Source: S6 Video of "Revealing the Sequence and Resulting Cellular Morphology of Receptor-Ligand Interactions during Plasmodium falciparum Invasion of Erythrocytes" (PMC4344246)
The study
The authors film live blood-stage P. falciparum parasites as schizonts rupture and release merozoites among human erythrocytes, and block chosen parasite-host receptor-ligand interactions to test what each contributes to the encounter.

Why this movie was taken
It is one of the blocking conditions. The parasites are strain W2mef with the EBA175 ligand gene deleted (ΔEBA175), which mainly use another ligand, PfRh4. The erythrocytes were treated with neuraminidase, which removes sialic acids from surface glycoproteins, and a soluble fragment of complement receptor 1 (CR1 CCP1–3) was added to compete for PfRh4. Single-panel transmitted-light view of a settled layer of erythrocytes at 37°C; no fluorescent marker. The caption gives 4 frames per second; the printed clock runs from −10 s to 180 s (the meaning of time zero is not stated). No scale is given.

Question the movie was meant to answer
With these interactions blocked, what do released merozoites do when they touch erythrocytes: do they stay attached, how much does the erythrocyte surface change shape, and do any enter?

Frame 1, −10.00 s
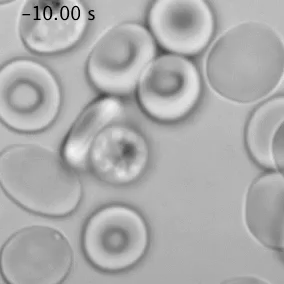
A late *Plasmodium falciparum* schizont is sitting among settled erythrocytes, still intact and apparently close to egress. Its host cell has rounded up, the haemozoin left from haemoglobin digestion is gathered into one dark clump, and the bright lumps packed around it are probably mature merozoites. A second pigment-bearing infected cell lies at the edge of the field.

In normal invasion, a released merozoite attaches, the erythrocyte membrane wraps and deforms around it, and its apex comes to face the surface. EBA and PfRh ligands act in this phase. PfRh5 then engages basigin, AMA1 and RON2 form the tight junction, and the actomyosin motor drives entry, typically within tens of seconds; the erythrocyte often turns spiky afterwards.

Here EBA175 is deleted, neuraminidase has stripped the sialic acids that several other ligands need, and soluble CR1 competes for PfRh4. PfRh5–basigin and PfRh2 should remain available, so the test is whether contact still leads to strong deformation and entry.

No merozoite is free yet. The nearby erythrocytes are mostly smooth discs, and one, tilted on edge, presses against the schizont, offering an immediate target. Several pale, flat cells lack the usual dimple, but they should still report a response: in the paper's companion movie of ΔEBA175 parasites without these treatments, flat, pale erythrocytes deform strongly and are invaded.

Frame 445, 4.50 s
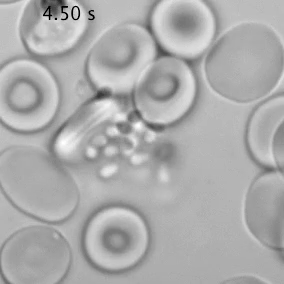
The schizont has burst, releasing its merozoites almost at once after time zero: the host cell is still whole at 0.00 s, is open by 0.25 s, and by 0.50 s roughly a dozen separate merozoites have spilled out. Zero therefore appears to mark the onset of egress. In other work, the protease cascade involving SUB1 and SERA6 opens the vacuole and cuts the host cytoskeleton, and the erythrocyte membrane then curls back and expels the parasites. That would suit this speed, though the membrane itself is not resolved here. The haemozoin is thrown clear, probably in the residual body, and drifts out of focus.

Merozoites already touch the nearest erythrocytes, with dark bodies along the near rim of one and at the junction between two others. The edge-on cell is tipped broad by the burst and swings back on edge by about 3.5 s, and a neighbour tilts, but both could simply have been pushed. Contact has begun; firm attachment, active membrane wrapping and entry are not yet evident.

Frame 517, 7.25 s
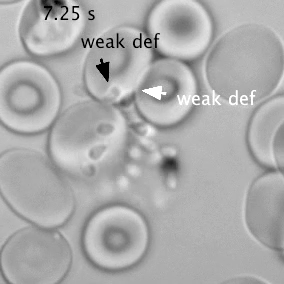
Merozoites are now attaching to erythrocytes, but the host membrane yields only slightly. From about 6 s the lower rim of the upper erythrocyte, where merozoites press against it, becomes shallowly scalloped, and by 7.25 s one merozoite lies just inside that cell's outline. The authors mark both sites "weak def", for weak deformation. These dents stay local and the rest of the disc keeps its shape, so contact alone can probably bend the membrane a little. The strong wrapping attributed in other work to EBA/PfRh binding, coupled to the parasite's actomyosin motor, is absent so far.

The edge-on erythrocyte topples flat, mostly between 6.25 and 7.25 s, and three merozoites now lie across its face. Because it swung into the spot where they were already clustered, they are probably on or under its surface; this overlap is not evidence of entry. Its rim remains smooth, so the broadening is a change of orientation. The haemozoin has come back into focus, with merozoites still beside it.

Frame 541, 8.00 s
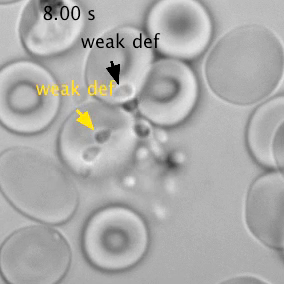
Merozoites are holding onto the erythrocytes while still shifting position, and the dents they cause remain small and short-lived. The toppled erythrocyte keeps rolling, and its merozoites shift across its outline roughly together; the lowest one fades toward the rim. They are therefore probably attached to the turning surface, rather than just overlapping it as I allowed earlier. The uppermost also swings from lying crosswise to a slanted teardrop, and the authors now mark weak deformation there, though tilting could produce part of this change.

On the upper erythrocyte, one merozoite moves sideways along the rim while the cell barely shifts, by rolling or perhaps gliding, so it is not yet anchored. The scalloped rim beside it smooths by 8.00 s, leaving a dark merozoite wedged between cells, and the authors' marker there has gone. Recoil of the elastic spectrin skeleton probably explains this. No merozoite is deeply wrapped or visibly entering; with these ligands blocked, adhesion evidently remains, probably through other surface contacts.

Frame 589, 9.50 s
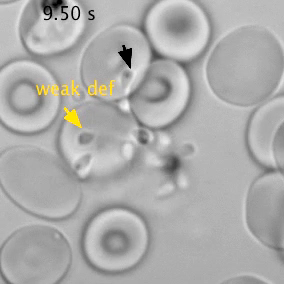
The merozoites stay on the erythrocytes while they move, and the host membrane relaxes instead of wrapping around them. On the upper erythrocyte, the tracked merozoite shifts inward from the rim and, between 8.50 and 9.00 s, changes from an oval to a compact dark spot beside a bright streak. It may have tipped end-on, an early step toward apical reorientation, but the cell is turning too and focus may contribute. The authors drop "weak def" here but keep the arrow, so attachment evidently outlasts the deformation.

On the toppled erythrocyte, two merozoites travel across the face while its outline hardly moves. They now spread apart, so carriage by a rolling membrane, which I favoured earlier, may not be the whole explanation; gliding or loose rolling could add to it. The upper one remains marked weakly deforming, with only a shallow local imprint.

Another merozoite reaches this cell's rim from the haemozoin cluster. No entry is visible.

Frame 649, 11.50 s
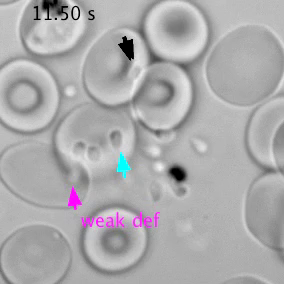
Merozoites are spreading their contacts to more erythrocytes, but each contact still produces at most a brief, local dent. The merozoite at the lower rim of the toppled cell has reached its pale, elongated neighbour. From 10.00 s the authors mark weak deformation there, and by 11.00 s the pale cell's end is shaded and curves under or over the toppled cell. Some of this may be simple overlap of the two cells, but it suggests that flat, pale erythrocytes respond like the others.

On the toppled cell, the earlier dent loses its label by 10.00 s while its merozoite stays and shifts toward the lower rim. Another appears across the face from 10.25 s, tracked without a deformation label, and a third joins by 11.25 s. The merozoite on the upper erythrocyte slides along toward the junction with its neighbour. Nearby shading deepens, more likely through tilting of the dimple than wrapping.

Adhesion thus persists, mobile and probably weak, with no visible entry.

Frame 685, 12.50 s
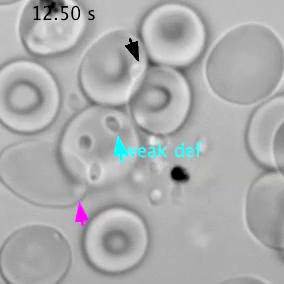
The merozoites keep shifting on the toppled erythrocyte, which responds with another shallow dent. The uppermost travels toward the far rim and tilts, and by 12.00 s the authors again mark weak deformation. A bright border surrounds it, but the cell's rim stays smooth, so any pocket beneath it is probably shallow. A second merozoite rises a little, while a third appears to move the opposite way, ending at the lower rim by 12.50 s.

These displacements exceed the shift of the cell's outline, but gliding is not the only explanation: a rolling cell would carry parasites on its upper and lower faces in opposite directions, and settling flat would spread them apart.

The pale cell loses its deformation label by 12.00 s and its shaded end then clears, while a merozoite stays at its tip; this fits elastic recoil, or changing overlap. The merozoite on the upper erythrocyte also remains attached, without marked deformation. Dents thus come and go while adhesion persists, and no entry is evident.

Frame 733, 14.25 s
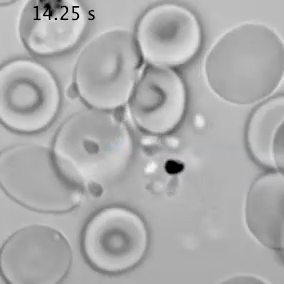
The merozoites are moving to the edges of the erythrocytes and the gaps between them, while the marked deformation ends. On the toppled cell, the uppermost merozoite reaches the rim by 13.25 s and lodges where three erythrocytes meet; the "weak def" label goes by 14.00 s. The lower one crosses the opposite rim and by 14.25 s protrudes beyond it, so neither had entered. The middle merozoite stays over the face, turning from a compact oval to an angular shape as its bright border fades, which suggests reorientation or a change of focus.

The toppled cell meanwhile slides over its pale neighbour, so rolling may carry these parasites as much as gliding does. The merozoite on the upper erythrocyte also slips into the crevice beside its neighbours.

All the authors' arrows are gone by 14.25 s although merozoites remain close by, so these may be lapsed interactions rather than clear detachments. Another merozoite drifts up to the upper erythrocyte's free side and touches it by about 14.00 s, without obvious wrapping.

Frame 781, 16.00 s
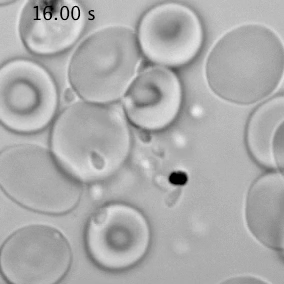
Merozoites are now letting go of one erythrocyte and meeting another, so their adhesion is reversible. The one protruding from the toppled cell's lower rim pulls clear by 14.50 s, crosses the gap and touches a smooth discocyte at about 15.25 s. By 16.00 s it overlaps that cell's margin, where the disc and its dimple keep their shape. This is a clear detachment, which I could not call earlier. The crossing is probably passive drift, and the overlap more likely places it on or under the surface than inside.

On the toppled cell, the middle merozoite slides toward the lower rim and becomes a slanted, bright-edged teardrop, while the cell shifts the opposite way and off its pale neighbour. Rolling could therefore contribute, and there is still no deep wrapping. The merozoite at the three-cell junction flattens into a wedge by 15.00 s and is replaced at 15.25 s by a bright body on the margin of the upper erythrocyte's neighbour, so it has probably slipped over or under that cell. Another hangs from this neighbour's free rim from about 15.25 s.

The merozoite on the upper erythrocyte's free side loosens into the notch beside the far discocyte. The authors mark no deformation, and no entry is visible.

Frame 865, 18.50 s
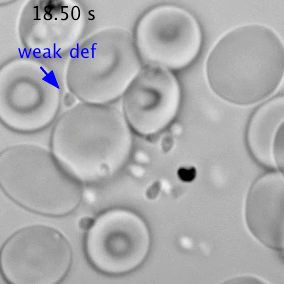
Adhesion continues to lapse and re-form, with another weak host response and no visible entry. The merozoite that had touched the upper erythrocyte's free side now lies in the notch between that cell, the far discocyte and the toppled cell. The authors track it from 16.50 s and mark weak deformation by 18.00 s. The adjacent rims barely change, so the membrane probably yields only locally where the parasite touches.

The merozoite overlapping the smooth discocyte's margin lies at its outer edge from about 16.25 s, confirming that it was on or under the surface. The disc keeps its dimple. On the toppled cell, the teardrop shrinks to a small ring near the lower rim, probably by tipping end-on or leaving focus, so this is not evidence of entry.

At the free end of the upper erythrocyte's neighbour, the hanging merozoite flattens against the rim by 18.00 s as the cell's end tapers, and a second teardrop arrives. This could be local pulling, but the whole cell is also tilting. The crevice merozoite darkens, then gives way to granular shading along this neighbour's other edge, perhaps as it slips underneath.

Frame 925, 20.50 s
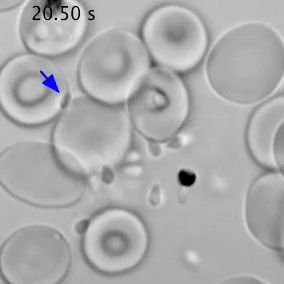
The erythrocytes relax back to smooth outlines while the merozoites hold on at their rims, so adhesion again outlasts deformation. The tracked merozoite changes partner: it moves from the upper erythrocyte's side of the notch against the far discocyte by about 19.25 s and narrows to a dark sliver along its rim. The authors drop "weak def" by 20.00 s but keep the arrow, and the disc and its dimple look undisturbed.

On the toppled cell, the small ring resolves into a dark teardrop that projects past the rim by 20.00 s, confirming that this parasite had not entered. The cell again overlaps its pale neighbour, so rolling may have carried it there.

The upper erythrocyte's neighbour broadens and its tapered end rounds out with two merozoites still hanging from it; tilting, which I offered as an alternative to pulling, now explains the taper better. The granular shading at its other edge moves inward and fades, while a bright body sharpens in its dimple from about 19.50 s. This may be a merozoite above or beneath the cell, or refraction by the dimple; it is not evidence of entry.

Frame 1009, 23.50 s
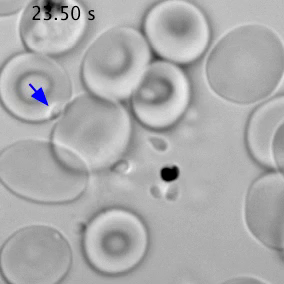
The upper erythrocyte's neighbour sheds both merozoites that hung from its end, so neither had formed the tight junction that in normal invasion commits the parasite to entry. One leaves the focal plane by about 21.25 s. The other holds until about 21.50 s, then stays almost in place as the cell draws away, and by 22.00 s it is a free teardrop that turns slowly. The cell meanwhile recovers a compact, smooth, dimpled form, which fits tilting or elastic relaxation. The bright body in its dimple broadens and shifts toward the upper erythrocyte, which leaves refraction and a merozoite on the surface both possible.

The tracked merozoite stays on the far discocyte, slipping along its rim to where that cell meets the toppled cell. Gliding or displacement by the touching cells could explain this, and no deformation is marked.

At the toppled cell's lower rim, the teardrop shifts along the edge and becomes a ring by 23.00 s, probably tipping end-on. The merozoite beside the smooth discocyte shrinks to a faint speck, perhaps leaving focus. No entry is visible.

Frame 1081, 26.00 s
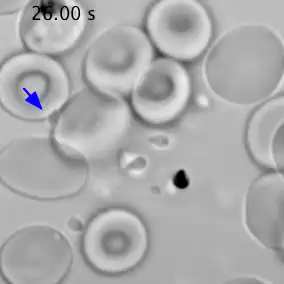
The merozoites keep coming off the erythrocytes without entering, and the toppled cell now loses the one at its lower rim. This parasite, a ring at 23.50 s, is left outside as the cell's rim draws back from about 25.25 s, and by 26.00 s it lies clear of the cell beside a second bright body, probably another merozoite. Tilting of the cell could have broken the weak contact.

In the dimple of the upper erythrocyte's neighbour, the bright body crosses to the junction between the two cells, lies beside a dark crease at 24.50 s and is gone by 25.25 s, leaving the dimple clean. That travel favours a merozoite on or under the surface over refraction. The crease may be a brief dent or overlap of the two cells.

The tracked merozoite stays in the gap between the far discocyte and the toppled cell, without marked deformation. The smooth discocyte's faint speck returns as a distinct oval outside its rim, confirming a focus or orientation change.

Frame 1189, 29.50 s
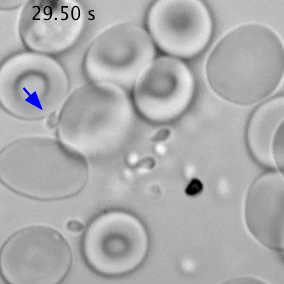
The system is settling into a state where most visible merozoites sit beside erythrocytes without engaging them. The tracked merozoite stays in the gap between the far discocyte and the toppled cell, darkening and stretching along that gap until 29.00 s. As the toppled cell's rim shifts away, it reappears by 29.50 s as a paler oval outside both cells. This shows it had not entered; its elongation was probably turning or compression between the cells. The toppled cell also broadens and overlaps its pale neighbour less, so it is still settling.

The teardrop shed by the upper erythrocyte's neighbour tilts and creeps back toward that cell, whose rim stays smooth. The merozoite freed from the toppled cell and the bright body beside it loosen, and other bright bodies around them come and go, probably merozoites tumbling through focus. Off a surface, merozoites cannot glide, so this is probably Brownian drift. The oval at the smooth discocyte holds its place and turns slightly, leaving the disc undisturbed. The authors mark no deformation.

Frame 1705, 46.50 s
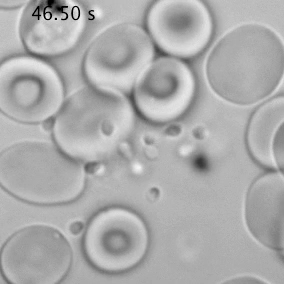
Merozoites re-engage erythrocytes after all, so the settled state I described at 29.50 s was premature, but the new contacts still do not progress. The shed teardrop reaches the rim of the upper erythrocyte's neighbour by 32.25 s and stays close for over ten seconds. Its broad end is against the rim and its tapered end, probably the apex, points away at 44.00 s; by 46.50 s it lies nearly along the rim. That orientation would not favour junction formation, and the rim stays smooth.

A teardrop from the free cluster comes into focus at the toppled cell's rim by about 36 s, crosses it broad end first within two seconds and then stays over the face, turning slightly. The membrane shows no dent, pinch or wrapping as it passes, and the blunt end leads, so it has more likely slipped under or over the spreading cell than entered. A third rests against the pale cell's end from about 41.00 s.

The free cluster disperses as some bright bodies resolve into ovals and teardrops, supporting merozoites drifting through focus. The tracked parasite keeps its place in the gap, though its arrow has gone. No erythrocyte has turned spiky, and no deformation is marked.

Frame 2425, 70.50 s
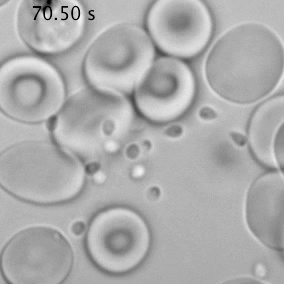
The merozoites are now mostly stationary beside erythrocytes, and the few new contacts still fail to progress. One reaches the open gap between the upper erythrocyte's neighbour and the large pale erythrocyte by about 54.50 s, then stays there, tapered end turned away from the neighbour. Another, drifting as a bright out-of-focus body, probably resolves into a teardrop by 62.50 s and meets the paired cells at the far side by about 68 s. Its broad end touches the rim and its tapered end, probably the apex, faces away, again unsuitable for junction formation. In simulations an egg-shaped merozoite adheres by its less curved side and needs rolling or wrapping to bring the pointed apex round [PMC8331178].

The teardrop beneath the upper erythrocyte's neighbour lies along a smooth rim for the whole interval, and those at the toppled cell, pale cell and smooth discocyte also hold their places. Weak adhesion could explain this, but so could settling onto the glass. Free bodies and the blurring haemozoin still drift through focus, so fluid motion continues. Over a minute after egress, no entry, marked deformation or spiky erythrocyte is visible.

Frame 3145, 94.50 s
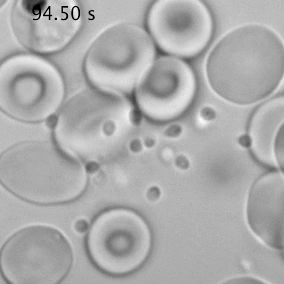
The free merozoites keep settling against erythrocytes, and still none goes further than contact. By about 73 s one has arrived in the crevice between the toppled cell and the upper erythrocyte's neighbour, where it stays to 94.50 s without visibly denting either. The teardrop at the paired cells first presses its broad end on the rim, then by about 80 s becomes a compact dark body there. It has probably tipped toward end-on, which hides where its apex points, so my unfavourable orientation may no longer hold; the rim remains smooth either way.

The parasite between the upper erythrocyte's neighbour and the large pale cell also loses its taper. Turning is likeliest, though rounding as the merozoite ages is possible. A bright body becomes a ring at 90.50 s and probably the new dark oval by 94.50 s, supporting merozoites sinking through focus.

The pigmented infected cell shifts and tilts but remains intact. No entry, marked deformation or spiky erythrocyte is visible.

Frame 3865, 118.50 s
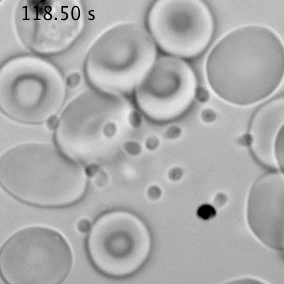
The remaining free merozoites are still settling among the erythrocytes, but late contact does not progress any further. One condenses into view at the free rim of the upper erythrocyte's neighbour by 110.50 s, lies just off it at 114.50 s and is back against it by 118.50 s, so it is at most loosely held while the rim stays smooth. Another resolves from a bright blur into an oval between the far discocyte and the upper erythrocyte by about 116 s and brushes the latter, and a third appears next to the haemozoin.

The merozoite at the paired cells regains its taper by about 100 s, pointing away from the rim. Its compact shape was therefore probably temporary tipping, and the unfavourable orientation, if the taper is the apex, returns. It keeps this blunt-end contact to 118.50 s, so a contact can be durable without becoming productive.

The haemozoin, probably in the residual body, sharpens by 110.50 s while the resting parasites stay in focus, so it has moved into the focal plane, probably by sinking. It wanders to a pale cell's edge and back. No entry, marked deformation or spiky erythrocyte is visible nearly two minutes after egress.

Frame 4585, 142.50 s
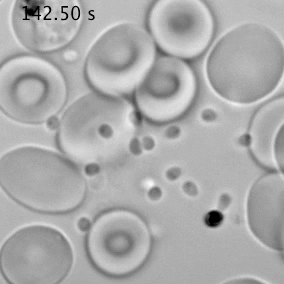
The merozoites still cling only reversibly, and the late contacts are ending rather than maturing into invasion. The one at the free rim of the upper erythrocyte's neighbour separates by about 122.50 s. A bright body beside its former position at 126.50 s, gone by 130.50 s, is probably this parasite leaving focus, so it had formed no lasting junction. The merozoite beside the far discocyte fades and is back by 123.00 s. After fading again, what is probably the same parasite touches the upper erythrocyte's rim several times between about 130 and 134 s, once overlapping it, without leaving a dent, and then drifts off to the pigmented infected cell. Repeated touching without capture is what weak adhesion would give.

The pale erythrocyte slides partly out from its overlap with the toppled cell, while the merozoite at its tip stays almost in place. Adhesion to the glass or the toppled cell therefore probably holds it more than the pale cell does. On the toppled cell, another changes from ring to dark oval, probably by tilting or refocusing, with no indentation. The crevice merozoite gains a bright edge by about 139–142 s, probably because the toppled cell's rim now overlaps it.

A bright ring at 138.50 s becomes an oval, again fitting sinking through focus. The erythrocytes stay smooth, with no entry.

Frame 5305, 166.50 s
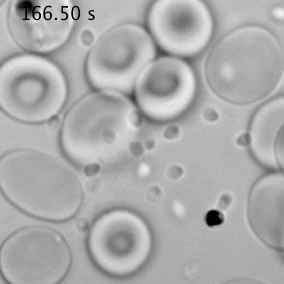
Nearly three minutes after egress, the encounter remains at reversible contact, with merozoites settling or drifting but none invading. The body beside the pigmented infected cell resolves into a dark oval by 150.50 s next to the upper erythrocyte and stays in that gap, without denting the rim. One free oval fades, brightens and returns more than once before drifting off as a bright body, probably lifted in and out of focus, while another bright body roams over the large pale erythrocyte without coming to rest.

The pale cell pulls farther from the merozoite at its tip, which stays in place, strengthening the case that the parasite is held by the glass or the toppled cell.

The crevice merozoite is already a bright-edged body just inside the toppled cell's outline by about 144 s, before any refocusing, so overlap by the toppled cell explains it best. The whole field then changes focus at about 158.50 s and again by 162.50 s, so the later fading of the merozoite over the toppled cell is not entry. No erythrocyte has turned spiky.

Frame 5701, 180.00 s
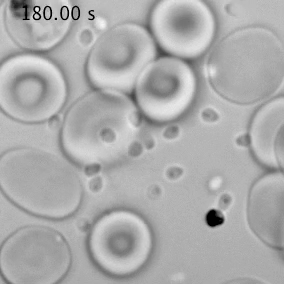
The encounter ends at weak, reversible contact, three minutes after egress. The merozoite over the toppled cell, which had faded, is dark again by 169.00 s, then pales and darkens once more, confirming tilt or focus changes, not entry. The crevice merozoite remains a bright-edged body at that cell's margin, so overlap still explains it best. A faint merozoite beside the one left at the pale cell's tip sharpens by 169.00 s and stays, probably having settled onto the glass.

Other bright bodies wander around the haemozoin and over the large pale erythrocyte without coming to rest. One passes the oval beside the pigmented cell, which reappears unchanged.

Marked deformation was weak, brief and confined to roughly the first 20 s, with no visible entry or spiky erythrocyte. This fits EBA/PfRh binding driving strong deformation before PfRh5–basigin can commit the parasite. In the companion movie of ΔEBA175 parasites without these treatments, erythrocytes crease strongly within about 6 s of egress and are invaded, so losing EBA175 alone does not give this outcome; the neuraminidase and CR1 contributions cannot be separated from one rupture.

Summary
In normal invasion, EBA/PfRh binding helps a merozoite deform the erythrocyte and present its apex. PfRh5–basigin engagement and a tight junction then allow motor-driven entry. Here the host cell is intact at 0.00 s, open by 0.25 s, and has released roughly a dozen merozoites by 0.50 s. They touch erythrocytes within seconds and shift over their surfaces. From about 6 to 20 s the authors mark several weak deformations, including one at a pale erythrocyte (11.50 s). Each is shallow and local and soon disappears, probably through spectrin-skeleton recoil, while its merozoite often remains. Contacts are reversible: one merozoite leaves the toppled cell at 14.50 s and touches a discocyte, another passes from the upper erythrocyte to the far discocyte by about 19 s, and the upper erythrocyte's neighbour sheds two by 22.00 s. Later, merozoites drift, touch and leave again (130–134 s), or rest beside smooth erythrocytes, perhaps held by weak adhesion or the glass. By 180.00 s none has visibly entered, and no erythrocyte has turned spiky.

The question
For this one rupture, the movie answers most of the question. Merozoites still contact and probably adhere, but visible detachments show that at least some contacts are reversible (14.50, 22.00, 26.00 s). Erythrocytes deform only weakly and briefly: labels appear at 7.25, 11.50 and 18.00 s, and the last is gone by 20.00 s. No entry is visible through 180.00 s, although bodies overlapping the toppled cell cannot be placed in depth. The paper's companion movie of ΔEBA175 parasites without these treatments helps with why: there, erythrocytes crease strongly by about 6 s and are invaded from about 10 s, so deleting EBA175 is not enough and the further loss of sialic acid and PfRh4 binding matters. Neuraminidase and CR1 cannot be separated here. A review of this work likewise reports weak deformation in this combination [PMC9008539]. Whether PfRh5–basigin engaged is not tested directly. In the companion movie of cytochalasin-treated merozoites, however, erythrocytes turn spiky although motor-driven entry is blocked, so the smooth cells here suggest an earlier stop.

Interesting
1. Marked deformation ends by 20 s, although new contacts continue. Merozoites may quickly lose motor activity or secreted adhesins, or late contacts may simply be settling. The timing is clear, the cause uncertain. Optical tweezers could present merozoites of known age to fresh erythrocytes; with neuraminidase-treated erythrocytes they already show very rare attachment [PMC11449297].

2. Merozoites cross the toppled cell while its outline moves less (9.50–12.50 s). This could be gliding without strong wrapping, but a rolling cell could carry them too. Confidence is low. Surface-bound beads would report rolling, and cytochalasin D would test actin dependence.

3. Late teardrops often point their tapered end away from the rim; one holds this position at the paired cells from about 68 s, apart from a brief tipping. If the taper is the apex, as in alignment models where weak adhesion and little wrapping must be offset by rolling [PMC8331178], reorientation may be failing. One study instead calls the wider end the apex [PMC11449297], which would reverse this reading. Several also look rounder by 180.00 s, perhaps from ageing, but tilt and focus make that uncertain. An apical fluorescent marker with fast 3D imaging, compared with unblocked parasites, would test both.

